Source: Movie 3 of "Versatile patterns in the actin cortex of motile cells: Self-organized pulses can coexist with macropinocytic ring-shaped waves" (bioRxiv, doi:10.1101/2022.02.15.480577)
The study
The authors combine a mathematical model of actin dynamics with live imaging of Dictyostelium discoideum to ask what self-organized actin patterns the cell cortex can support. They use the axenic lab strain AX2, grown together with bacteria instead of in liquid medium alone, and make giant cells by electric-pulse-induced fusion so that the cortex can be watched over a large area.

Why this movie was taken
It is one of the live recordings of actin in the cortex of giant cells grown on bacteria. The view is of the substrate-attached bottom membrane. Green reports actin, brighter where there is more of it; the exact fluorescent marker is not named in the text available. Single panel, 439 frames, 512 by 512 pixels. No clock or scale bar is printed, and the frame interval is not known.

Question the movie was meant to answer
What actin structures appear in the cortex of such a cell, how do they move, and what happens if they meet?

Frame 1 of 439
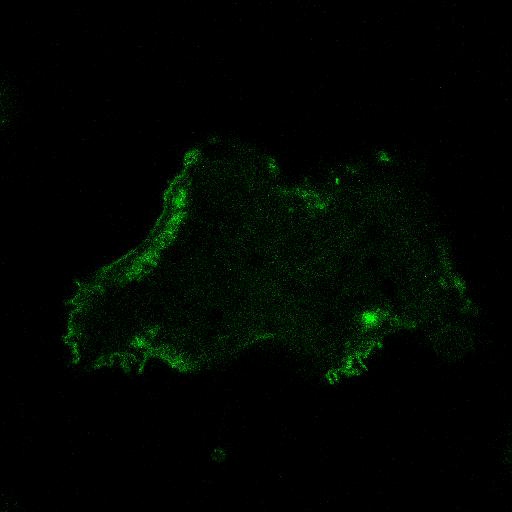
The cell is a giant Dictyostelium made by fusing many amoebae, so one continuous cortex, the thin actin layer under the plasma membrane, spreads over a large area of substrate. In Dictyostelium generally, Ras, PI3K and Rac signalling switches on Arp2/3-driven branching of actin. This self-amplifies locally, while delayed inhibition and disassembly shut it down, so the cortex is excitable and can carry travelling waves or pulses. An ordinary amoeba is barely larger than such a structure. Fusion gives the patterns room, and the movie asks which ones form, how they travel and what happens when they meet.

At this moment, filamentous actin is concentrated mostly near the cell's borders. The longest assembly is a band along the concave flank, where a thin marginal line runs beside a broader, patchier strip just inside it; this could be a wave near the edge or a thickened border cortex. Short spikes and folds mark two of the cell's corners, probably filopodia and ruffles. A compact, intense focus lies inside the border near one folded region, possibly a newly started patch or an endocytic cup, and weaker patches sit near the opposite margin. The broad interior membrane carries only dim, even signal, so most of this cortex appears quiescent. One frame cannot show which structures travel.

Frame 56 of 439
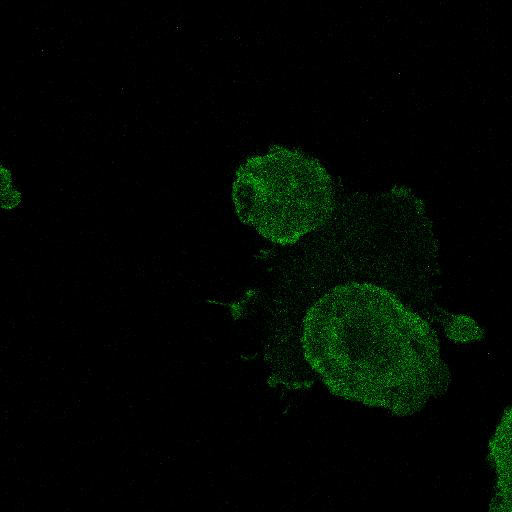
The cortex fires, its two narrow fronts collide and vanish, and broad domains then grow. Early on, actin thickens into broad bands along three borders while two narrow wave fronts cross the membrane toward each other: one lies inward of the concave flank, supporting the wave reading of that band, the other grows from the former focus. Actin between them drops to about a third of its starting level by frame 12, and each front leaves brighter, even cortex behind. They run nearly parallel by frame 26, touch at 27, are one fading line at 28 and are gone by 29; neither passes through the other. This is head-on annihilation. It would follow if each front leaves a refractory zone, or if both border the same actin-poor state and have used it up.

Two compact patches, at a corner and the lower border, take shape within the fading border bands just before the collision ends. They expand into large actin-rich domains, probably by self-amplifying Arp2/3 assembly recruiting neighbouring cortex. By frame 56 the larger one has a denser rim and a dimmer centre, suggesting disassembly behind an advancing front; the two have not met. Meanwhile the far lobe withdraws, leaving thin strands, probably retraction fibres, and the opposite lobe shrinks to a tethered knob.

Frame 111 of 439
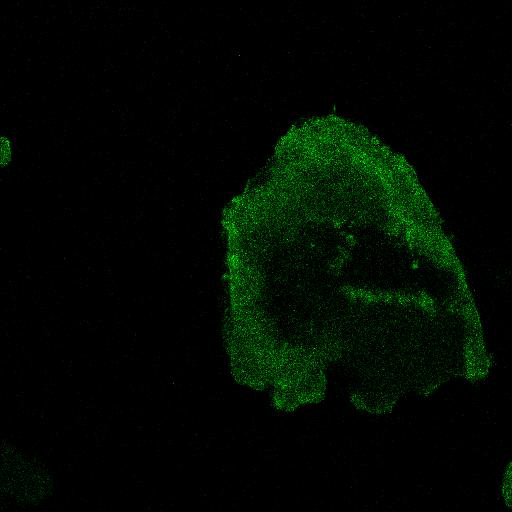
The two actin domains become expanding rings, collide and merge into one. Their centres clear by frame 65, the larger darker even than the quiescent cortex, so disassembly outpaces assembly behind broad advancing bands. The bands touch by frame 74; by about frame 85 the actin between them has gone, joining the two cleared territories inside a shared outer band. Annihilation at the contact fits, with each front probably running into the other's refractory cortex, while the free flanks keep advancing. Alternatively two signalling patches fuse, so the border that nucleated actin between them no longer exists. Where the bands reach the border the cell spreads, probably by Arp2/3-driven protrusion, as the remaining quiescent lobe is absorbed or withdrawn.

The outer band opens along the lower border, and a narrow front then moves inward between its broken ends. It leaves dim, even cortex behind and nearly actin-free cortex ahead, so it probably separates two membrane states. In other Dictyostelium work, actin waves arise at the border between PIP3-rich and PIP3-poor membrane (PMC2851664); no lipid marker tests that here. A second short segment enters from the upper flank and fragments by frame 111.

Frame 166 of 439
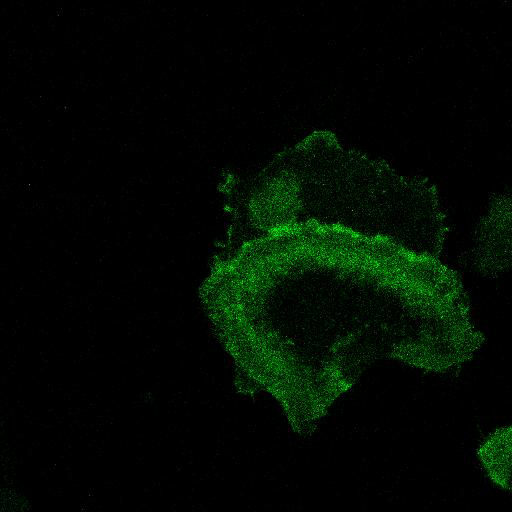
The cortex resets and then re-excites from an existing actin domain. The narrow front sweeps toward the apex, breaking up as it replaces nearly actin-free membrane with dim, even cortex. By frame 139 it has closed that pocket and the old outer band has faded to the border. This supports the earlier reading of a front between two membrane states, with the advancing one being the quiescent state.

Meanwhile the surviving band end at the lower border curls into this restored cortex, and by frame 139 it nearly encircles an actin-poor centre. This looks like re-entry: a broken wave's free end turning into cortex that has probably regained excitability, as in a spiral. The resulting ring then widens, spreading the flanks outward as its dense, scalloped leading edge advances toward the apex. Short narrow segments reappear in its rear opening, probably recovery fronts again. A separate patch ignites near the upper flank and grows; by frame 166 the ring almost touches it, but their interaction is not yet visible.

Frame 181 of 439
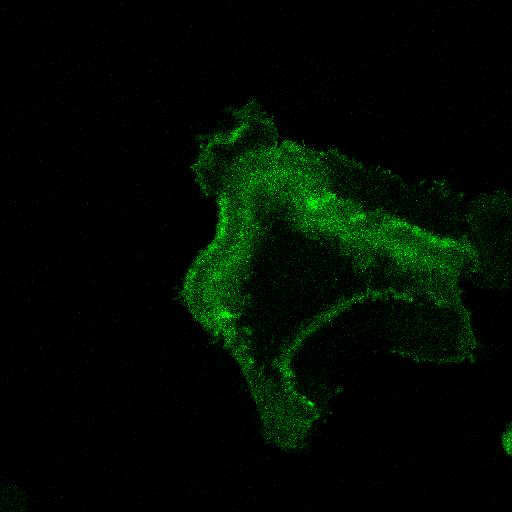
The ring and the patch meet and become one actin domain, repeating the earlier collision. They touch by frame 169, and by frame 173 the ring's dense rim has gone where they join, while its free front keeps advancing. Actin fills the junction first. By frame 181 the actin-poor interior has extended into it, leaving one outer band bent around both territories and reaching the upper border. Probably neither front can re-excite cortex the other has just fired, so the contact dissolves from inside.

Behind the band, the short rear segments link into one continuous narrow arc that sweeps into the actin-poor interior. The thick band end on the lower flank fades to dim, even cortex, supporting a recovery front; near the concave margin, however, signal is low enough that lost adhesion is possible.

Meanwhile scattered border spots beside the patch grow into a curled, actin-rimmed lobe, probably a protrusion spreading onto the substrate, while the flank below it draws inward.

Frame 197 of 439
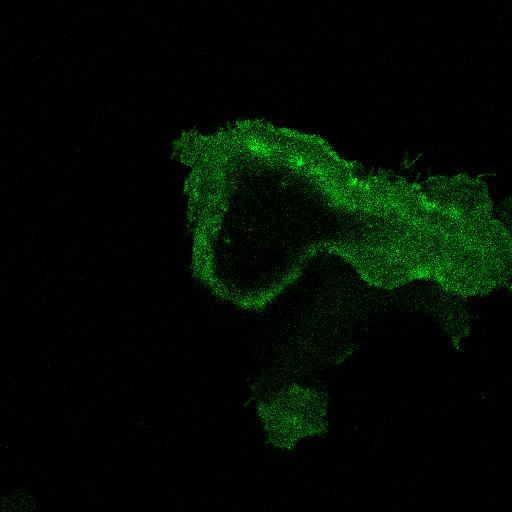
The cortex now encloses its actin-poor territory in a single rim and begins to erase it. The narrow recovery arc lets go of the rear lobe and joins the thick band on the outer flank by frame 186. The joined rim then moves inward and the flank band thins, as expected if quiescent cortex keeps replacing the spent state. Faint, even signal behind it favours attached, quiescent membrane over lost adhesion.

Toward the opposite end, actin refills the narrowing arm of the pocket, and the arc reverses direction there. It retreats inward until about frame 189, then bulges back into the dim cortex by frame 197, while its other half keeps moving inward. Probably this cortex has regained excitability, so a recovery front has become an activating one.

The advancing front also overruns the curled lobe and the dim upper flank, and that end of the cell spreads. The rear lobe keeps moderate actin beyond a dim neck, perhaps an island cut off by the arc.

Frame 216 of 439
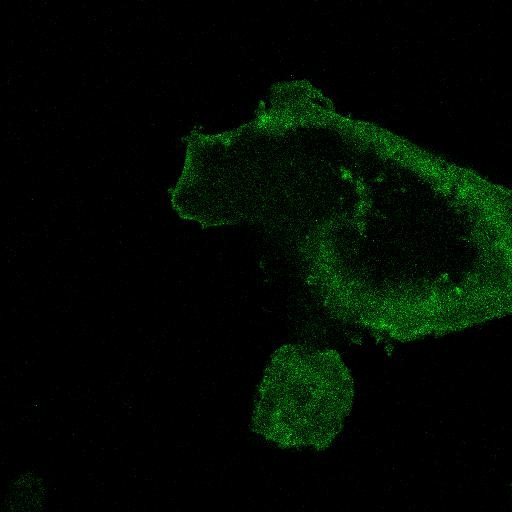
The cortex splits into recovering and firing halves, then starts another cycle. The rim breaks by frame 200 where inward-moving recovery arc meets outward-bulging domain, which supports the earlier idea that these parts had become different fronts. The arc sweeps across the old pocket, flattens, fragments by frame 213 and is gone by frame 216, leaving dim, even cortex and a thin concave border where the thick flank band had been.

The other half expands into the restored cortex and spreads the cell's lower border. Between frames 203 and 210 its centre clears, probably as disassembly overtakes assembly, leaving a broad band hooked around a new actin-poor territory dotted with transient puncta. A short, patchy segment forms at the gap and moves into this territory, probably the next recovery front. The hooked band again resembles re-entry from a broken wave.

The rear lobe grows rounder and broader, so it is actively spreading rather than fading as a remnant. The neck is now barely detectable; whether it is severed is unclear.

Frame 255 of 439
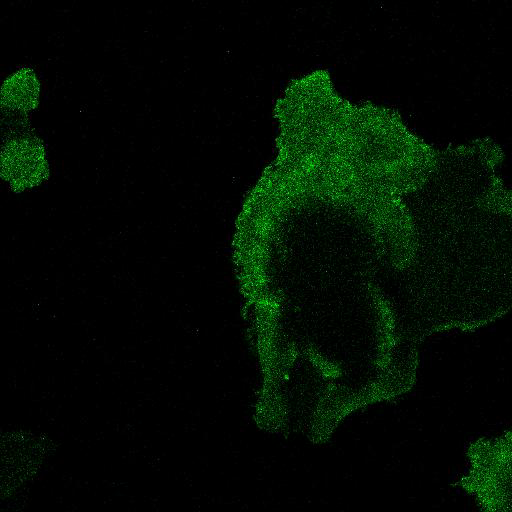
The cortex keeps re-entering its own recovered territory, then gathers separate fronts into one domain. The upper flank band fades to a thin border by frame 235 as a narrow recovery segment sweeps across the old pocket, leaving dim, even cortex. The hooked band's free end curls into that restored cortex, turning like a spiral arm; by frame 255 it and the recovery segment almost enclose the pocket.

Two patches ignite, at the apex and upper border, grow, and meet the curled band. Actin fills the dim cortex between them by frame 255; if this repeats earlier collisions, the junction should clear next. The quiescent concave lobe is withdrawn or overrun, while the active flank spreads outward.

Actin bridges the rear lobe to the main band by frame 229. The lobe's centre then clears, and the barrier to the main pocket breaks into short segments, making a lasting membrane connection more likely than the isolated island suggested earlier.

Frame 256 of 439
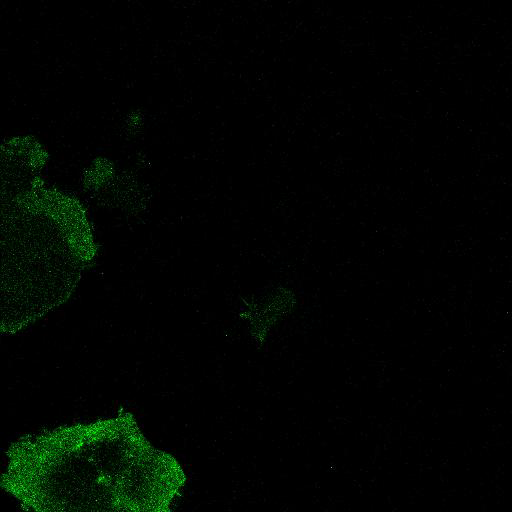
The cortex did not collapse between these two frames. The view shifted sideways, by about three quarters of its width, as shown by the thin lower border and the lower neighbour reappearing at the opposite edge. The collision region is now out of view, so whether the new junction clears from inside, as predicted, cannot be tested here.

The shift reveals the far part of the dim cortex beside the merged domain. That cortex keeps low, even actin and a thin lower border, consistent with the quiescent state, but its far flank carries a broad actin band whose end was just visible before. The band ends partway along the margin, so it may be a separate wave with a free end. This territory is probably continuous with the giant cell, although a touching neighbour is possible.

The lower neighbour has a broad actin band around an actin-poor centre with bright puncta, suggesting that the same firing-and-clearing pattern is not unique to one cell.

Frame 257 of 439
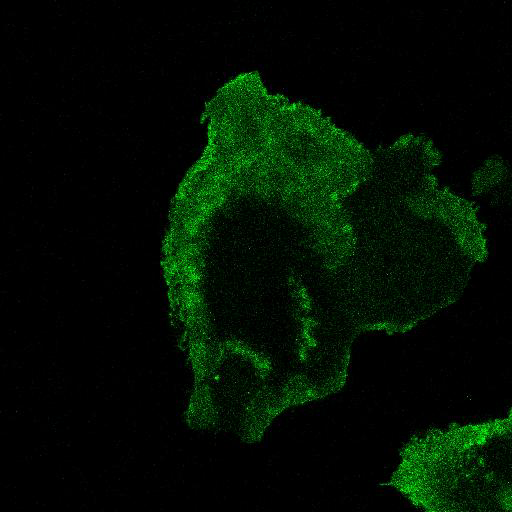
The cortex changes little here; the view shifts back and puts the giant cell's whole membrane in sight. The far territory now looks like part of this cell: its dim, even actin runs without a visible border into the cortex behind the narrow recovery segment. This supports the continuity suggested last time and makes a touching neighbour less likely.

The merged domain still fills the apex and upper border. Its junction has only shallow dimmer areas, so the predicted clearing from inside is not yet established. Below it, nearly actin-free membrane lies between the thick flank band and the recovery segment, with gaps at both ends of that segment. The recovery front is therefore still broken, and the two membrane states meet there without an actin wall.

The domain's scalloped edge and the far flank's band now border the same quiescent cortex from opposite sides. If that cortex is excitable and both fronts advance, they should meet there, giving another collision test.

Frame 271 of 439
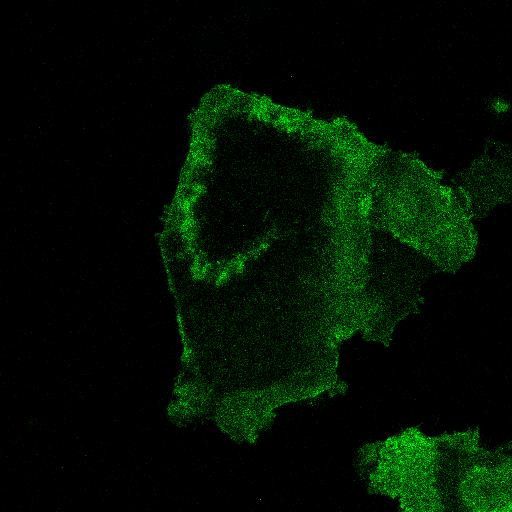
The cortex clears its newest junction and begins the collision anticipated on its far side. By frame 262 the actin-poor territory has expanded through the merged domain to the apex, leaving a band around it. This confirms the predicted clearing from inside and again fits disassembly after firing.

The two recovery segments meet by frame 266 and form one arc. This arc joins the outer flank band, which then peels off the border and moves inward, leaving a thin margin and dim, even cortex. The flank band has therefore probably become recovery front too. The arc's inner end fades out inside the pocket, so the two membrane states still meet there without an actin wall.

The opposite band's free end grows to the lower border as the band advances into the far quiescent cortex. The far flank's band thickens into a domain and touches it by frame 271. Actin fills the contact, but clearing has not begun. The remaining quiescent wedge shrinks as its margin retracts.

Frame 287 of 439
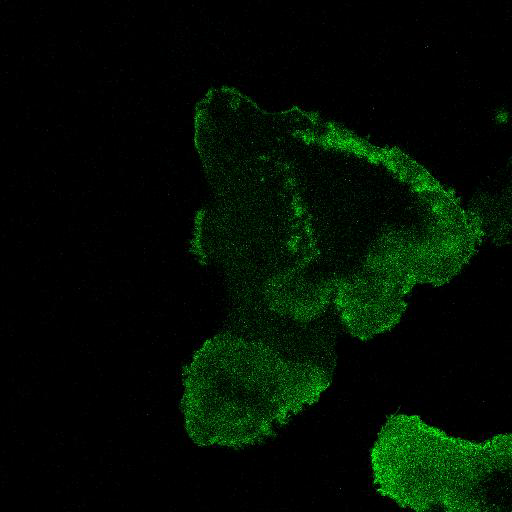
The cortex clears its new junction and starts another cycle on two sides. Actin fills the contact between the band and the far domain by frame 274. The actin-poor interior then expands through it from about frame 279, again leaving one outer band. This is the same outcome as earlier collisions, probably because neither front can re-fire spent cortex. The quiescent wedge between them is overrun or withdrawn, leaving a notch.

On the opposite side, the recovery arc and flank band shrink and fragment as dim, even cortex replaces the pocket up to the apex. From frame 282 actin puncta line up along the previously actin-free edge of the pocket. The two membrane states therefore existed side by side first, so actin probably decorates this boundary rather than creating it.

The outer band's lower end curls into recovered cortex, as in earlier re-entry. Separately, the patch at the lower border widens into a rounded lobe with a dimming centre. The quiescent cortex between them narrows to a waist, probably by retraction.

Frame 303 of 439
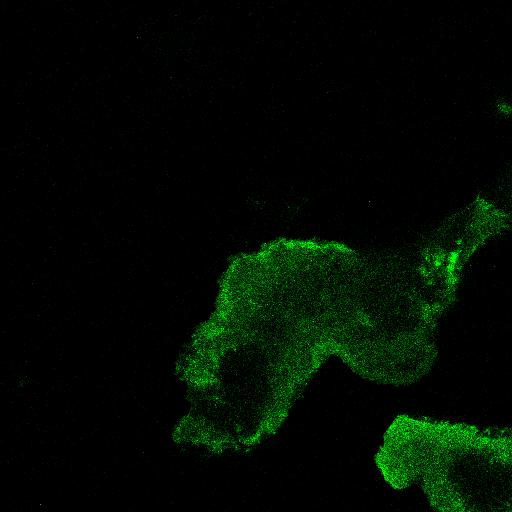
The cortex closes its old actin-poor pocket while another domain fires across recovered membrane. The puncta along the pocket edge gather into a short recovery segment, and the flank band peels inward and shortens with it. By frame 298 they enclose a narrow wedge, and by frame 303 only clustered bright puncta remain, probably the last boundary actin as the two state borders converge.

Meanwhile the curled end expands and meets the lower lobe, whose centre has cleared, by frame 295. The dense rim at their contact disappears by frame 298, but moderate actin still fills the junction at frame 303, so clearing from inside has not yet followed. Actin also fills the gap toward the outer domain, and the front reaches the upper border.

The quiescent upper lobe thins into a tail, leaves probable retraction fibres, and is gone by frame 303. Myosin II contraction probably pulls it in, since low-actin cortex lacks protrusive drive, but myosin is not labelled.

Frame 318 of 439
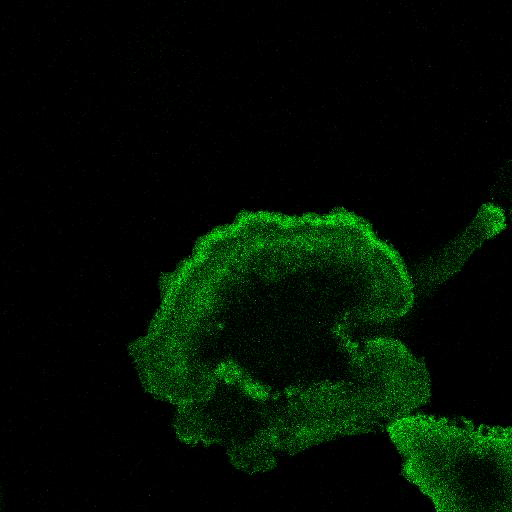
The cortex clears its latest junction and fires outward as one arc, while recovery begins at both open ends. By frame 308 the actin-poor interior of the lower lobe has extended through the merged domain, the clearing still missing at frame 303. The bright boundary puncta of the old pocket vanish over the same frames, consistent with its closure. The new outer band develops a dense, scalloped rim ahead of a broader, dimmer zone, probably fresh Arp2/3-driven assembly in front of older filaments being dismantled. The border spreads with it, filling the concave flank and reaching the neighbour.

By about frame 310 a thin segment marks the line where quiescent cortex meets the pocket between the band's ends; by frame 318 that cortex has become a narrow notch with the segment at its tip. At the lower lobe's neck another short segment appears by frame 311 and thickens but moves little; dim cortex lies behind it and darker pocket ahead, as with earlier recovery fronts. The upper end curls around the notch, possibly another re-entry. The remaining quiescent cortex narrows to a stalk with an actin-rich tip, probably a retracting tail.

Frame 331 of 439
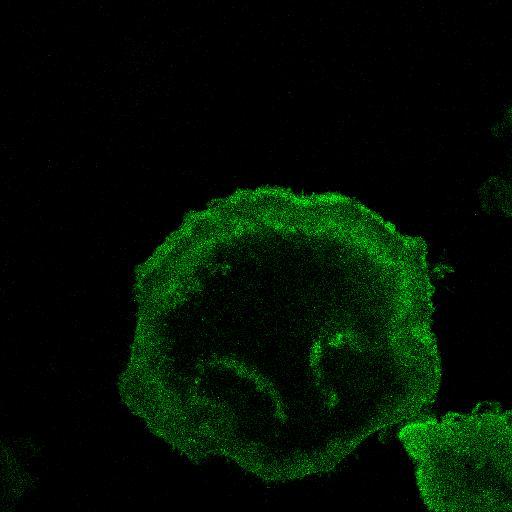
The cortex fires around its whole border and traps two inner arcs inside. The curled upper end and the lower lobe close over the notch by about frame 325, and actin fills the contact. The actin-poor territory meanwhile expands through the lower lobe, so by frame 331 one broad band encircles the cell. The re-entry suggested at the notch therefore ended in another merger rather than a sustained spiral.

Both recovery segments survive, detached from the border. The lower one lengthens and bows with little net movement, while the notch segment curls into a C and creeps inward around cortex that still carries roughly twice the pocket's actin, probably quiescent membrane left by the closure. Behind the lower arc, residual band actin makes the membrane state hard to read.

The cell rounds and spreads as its tail retracts to a frayed remnant. The scalloped rim dims while an inner ridge in the upper band strengthens to match it. The rim has lain at the cell edge throughout, so reaching the border does not explain the change. In other Dictyostelium cells SCAR/WAVE, an Arp2/3 activator, rings PIP3 patches, including those of basal waves (PMC5154761), so the two ridges may be the leading and trailing edges of one signalling zone.

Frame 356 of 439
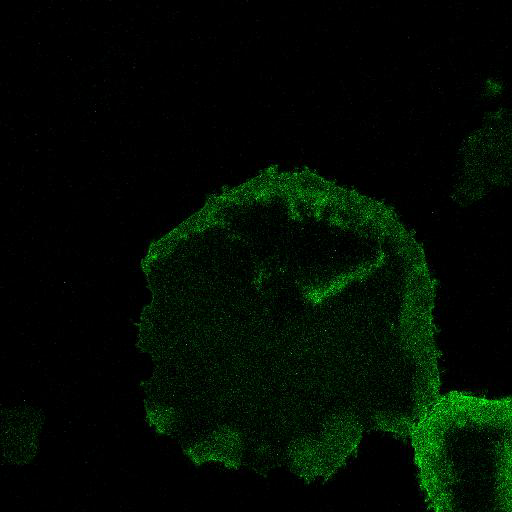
The cortex resets over its lower half, then starts firing again there. The two trapped arcs straighten and line up by frame 339 into one interrupted recovery front across the cell, which sweeps toward the upper border. Behind it the membrane gains dim, even actin, more than twice the pocket's level, so actin clearly separates the two states. As recovery reaches the lower and left borders, their broad band thins to a margin, probably because the signals driving assembly have ended there.

The front's right half stays a dense, nearly straight segment, while its left half breaks into puncta. The states still meet across the gap, again suggesting that actin decorates this boundary. The upper band persists, but by frame 356 its inner edge frays into strands.

The lower band does not fade evenly. From about frame 341 it breaks into separate thickenings, and these grow inward as patches, so new firing probably starts from surviving band actin rather than from wholly quiet cortex. They have not met. The left margin becomes scalloped and draws in slightly, probably through retraction without protrusive actin. The neighbour's evenly actin-filled domain clears at its centre, repeating the firing-and-clearing sequence independently.

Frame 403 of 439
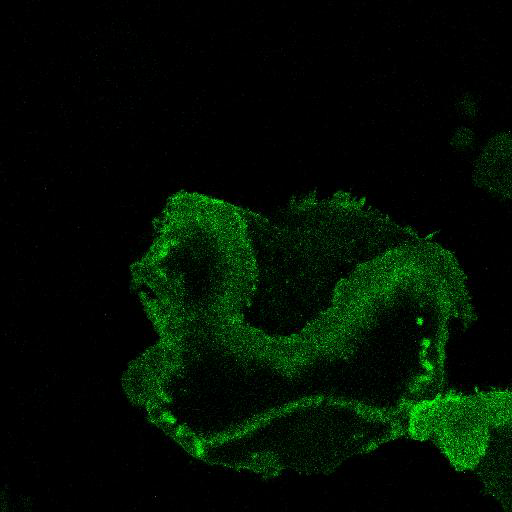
The cortex finishes its reset, then fires inward from the border and begins recovery behind the new wave. By frame 364 the interrupted front has gone and dim, even cortex fills the old pocket; the upper band thins to a margin. The lower patches merge by frame 372, while a patch emerging from the fading outer flank grows and meets them by frame 379. A dense seam marks this contact briefly, perhaps where the two assembling fronts overlap, and is gone by frame 387. The actin-poor interior then spreads through the junction, leaving one band advancing into quiescent cortex.

Recovery starts at the lower border: by frame 395 a narrow arc bows off it around a small dim area, which widens by frame 403. Probably the oldest spent cortex recovers first. Puncta line the opposite flank, possibly another boundary forming.

A separate upper patch joins the band and clears at its centre, but their junction remains filled. Both corners protrude as the quiescent upper margin between them draws inward.

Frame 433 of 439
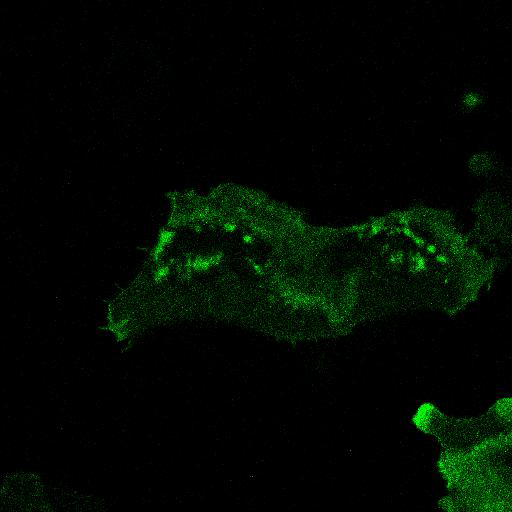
The recovering cortex splits its actin-poor pocket, backfires and then withdraws. The upper patch's junction clears by frame 408, as in earlier mergers. The recovery arc sweeps inward behind the band, moving faster than the band itself, and its middle thins where it catches the band's rear. By frame 418 actin bridges that gap, leaving two pockets, each bounded by a dense recovery segment. The flank puncta join the right segment, supporting them as boundary actin.

From frame 418 the bridge bulges backward into recovered cortex, with a denser leading edge by frame 428. Probably this membrane could fire again, as when the arc reversed earlier. The bulge persists at frame 433 as a narrower, V-shaped front almost as dense as before, so the reversal outlasts the shrinking pockets beside it.

Meanwhile the band's two limbs close the upper quiescent notch into a cleft. Both pockets shrink amid clustered puncta as recovery converges. Between frames 423 and 433 the low-actin lower cortex retracts rapidly, separating from the neighbour. Myosin II contraction probably drives this where protrusion is weak, leaving an elongated cell stretched between its actin-rich ends.

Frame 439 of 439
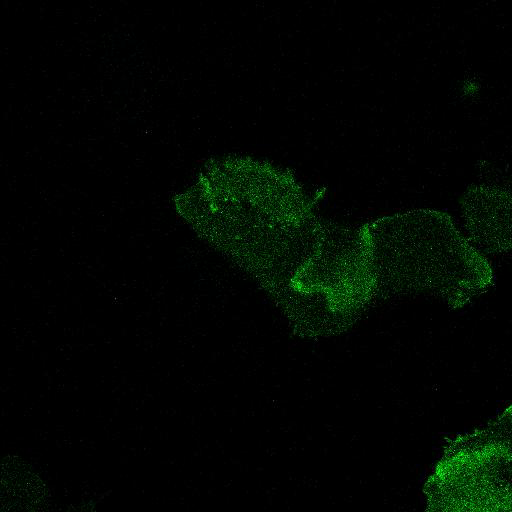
The cortex finishes recovery in both pockets while its central domain survives and builds up again. The left pocket shrinks into a cluster of actin puncta by frame 435, and these fade as dim, even cortex replaces it. The right pocket's puncta disappear by frame 437, and the band outside it thins to a margin except at the far corner, consistent with its driving signals ending. Loss of boundary actin as each pocket closes again suggests that actin decorates the border between membrane states.

Between them, the V-shaped front thickens and fills with actin, forming a compact domain with dense edges by frame 439. The backward bulge has therefore become a lasting active domain; probably it keeps activating recovered cortex, though no new clearing is visible yet.

The lower left tail snaps in between frames 436 and 437, probably through myosin II contraction and adhesion release, while the still actin-filled upper lobe advances. Asymmetric activity thus turns into opposing protrusion and retraction.

